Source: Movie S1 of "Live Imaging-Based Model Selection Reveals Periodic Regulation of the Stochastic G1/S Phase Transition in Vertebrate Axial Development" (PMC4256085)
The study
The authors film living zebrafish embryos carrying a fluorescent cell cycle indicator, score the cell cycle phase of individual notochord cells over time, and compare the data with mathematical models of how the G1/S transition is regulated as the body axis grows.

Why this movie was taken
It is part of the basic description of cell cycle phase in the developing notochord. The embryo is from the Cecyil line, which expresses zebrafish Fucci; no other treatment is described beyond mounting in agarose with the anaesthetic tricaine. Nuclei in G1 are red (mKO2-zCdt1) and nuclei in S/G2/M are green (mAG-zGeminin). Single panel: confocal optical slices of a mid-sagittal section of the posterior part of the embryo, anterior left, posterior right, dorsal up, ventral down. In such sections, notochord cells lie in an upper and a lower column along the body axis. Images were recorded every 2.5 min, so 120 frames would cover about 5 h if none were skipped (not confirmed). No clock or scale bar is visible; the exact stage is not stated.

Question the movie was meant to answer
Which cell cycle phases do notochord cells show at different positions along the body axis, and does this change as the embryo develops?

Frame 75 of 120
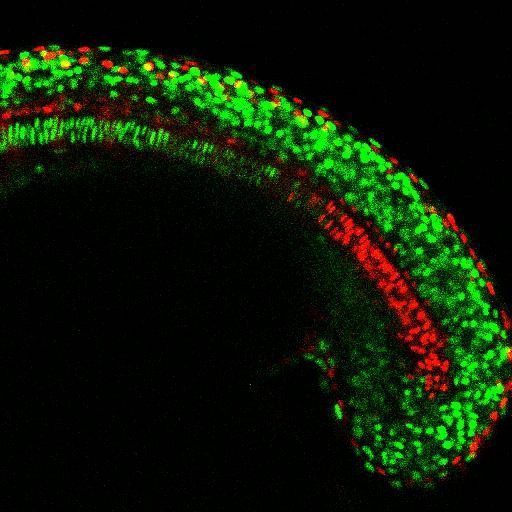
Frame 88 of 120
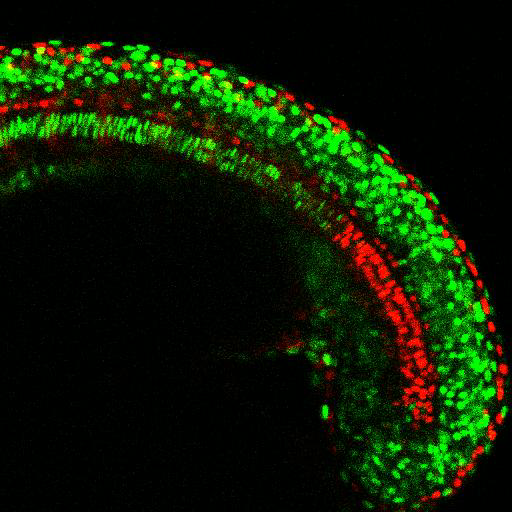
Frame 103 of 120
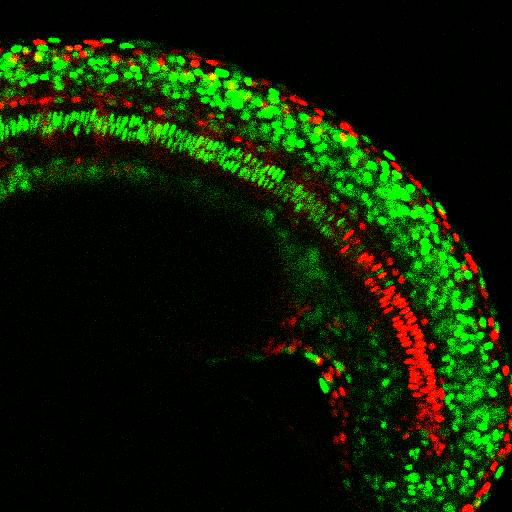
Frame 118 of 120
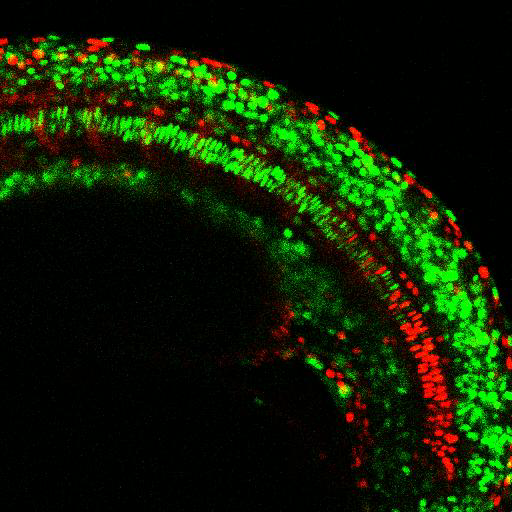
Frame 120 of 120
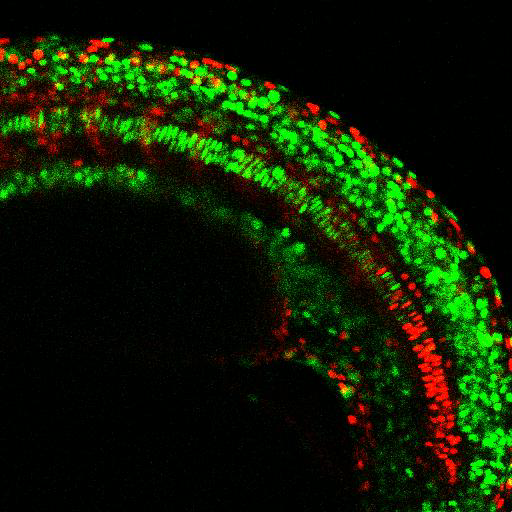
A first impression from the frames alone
Younger notochord cells enter S phase before older neighbours, so position and age do not set G1 exit exactly. Seen: a lone geminin nucleus brightens in the upper column inside the Cdt1-positive zone, then others follow near it, while a few Cdt1 nuclei just anterior keep their reporter into the last frames. Established: opposite changes of Cdt1 and geminin mark G1/S. Inference: a strict positional front or a fixed timer would switch the anterior cells first. Variable birth phase, an unstable CDK inhibitor level or a probabilistic G1 exit could let later recruits overtake. Cells may also have joined out of order by intercalation, so position is an imperfect measure of age.

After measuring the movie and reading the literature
Notochord cells enter S phase out of order
In one filmed zebrafish embryo, many notochord cells begin copying their DNA before cells in front of them, a few by an hour or more; the movie's own paper already reports and models this, and whether the early cells are really younger was not measured.

What cannot be settled comes first: no one measured the age of these cells. The movie is a chosen optical plane without tracked mitoses, so 'younger cells go first' is an inference from position.

What is seen is clear. Newly formed notochord cells sit in G1 and enter S phase in a zone that moves tailward. In the main movie the lead nucleus loses its G1 reporter and gains geminin, crossing at frame 95-97. A neighbour just anterior crosses at 102-108, and three of three anterior laggards traced had not crossed by frame 120. One of them, directly anterior to both green nuclei, is about an hour behind. These nuclei keep their places in the rod, while two of two traced floor-plate-like nuclei slide past.

In the authors' scored cells from one embryo, 22 of 49 adjacent upper pairs and 15 of 49 lower pairs are inverted. Of cells with observed entry, 29 of 43 and 25 of 39 overtook at least one anterior cell, but only 5 of 43 and 1 of 39 by an hour or more. A deterministic control gives none.

The paper reports this outright: cells do not switch 'in the exact order of their position, but rather in a stochastic fashion'. It plots each entry time, shows the mixed window in three embryos and fits a constant exit chance behind a travelling cue.

The cause stays open. The paper's memoryless model, re-run, spans the inversion rates seen. So does a position trend with symmetric Gaussian scatter, as variable cell age could give. Residual skew leans away from the memoryless late tail (-0.49 upper, +0.17 lower), but both bootstrap intervals include zero and one early cell carries the upper value. Two more measurements sit badly with the published model: its measured pair differences have more weight at 50-100 min than the fit, and my neighbour correlations, 0.06 and 0.14, are at or below the low end expected of its 16-cell steps.

I found no sign that a switched cell recruits neighbours. My positive control finds tenfold contagion in 95% of runs but threefold in 33%, so weak spread is not excluded.

The quick next test is the same residual analysis on the authors' other tracked embryos. The decisive one is lineage tracking: if sisters switch no closer together than unrelated cells at the same position, shared age is not the cause.

Verdict: real, and already in the source paper for position; untested for age.

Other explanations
(1) Variable age with a timer: about 35%. A position trend plus Gaussian scatter of SD 25-33 min gives 6-14% inverted pairs and skew -0.7 to +0.7, covering both columns. It fits at least as well as memoryless exit and cannot be told from it here. (2) Out-of-order intercalation before frame 80: untested; would undermine 'younger', not the inversion; could supply rival 1's age scatter. Against it during the event: order held over frames 80-120. (3) Floor plate overlap: below 5%. Two of two traced dorsal red nuclei slide about 32 px posteriorly relative to the rod, while F, E, B, A, C and D move 5 px or less. Out-of-column overlap in z is untested. (4) Spread from the first green cell: about 10%. Lag-1 residual correlations are 0.06 (p 0.28) and 0.14 (p 0.16). The positive control detects tenfold contagion in 95% of runs but threefold in only 33%, so weak contagion is not excluded. (5) Focus or bleaching: below 3%; red falls and green rises in one nucleus beside unchanged neighbours. Source-of-scatter shares are rough and overlap.

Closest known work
PMC4256085 (opened; the source paper): same cells, same out-of-order switching, plotted and modelled. Left as new: only the untested age claim and a weak hint about the shape of the scatter. PMC13615686 (opened, passages): progenitor addition and vacuolation in zebrafish notochord; cites low tailbud proliferation; no G1/S ordering in the passages found. PMC8327291 (opened; no match for cell cycle, proliferation, intercalation or division): axis elongation. PMC4802413 (search opening only): stochastic model of G1/S in single human cells. The 2009 Cecyil paper (source reference 48) was not found in the open collection (a check tried an id from memory) and was not checked.

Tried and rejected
The first trace of 'laggard_red_ant' sat on the edge of the second green nucleus and falsely crossed; redone. First S3/S4 detection merged dots (34 instead of 60 cells); redone. The 'early leaders' claim of my first draft was tested and weakened: one cell carries it. The contagion test lacked a positive control; added, and it is weak below about tenfold contagion. A stepped 16-cell window, the paper's preferred model, predicts median lag-1 correlation 0.32 (95% 0.08-0.52); the measured 0.06 and 0.14 are at or below its low end, with my residual method and one embryo, so this is not a test of periodicity.

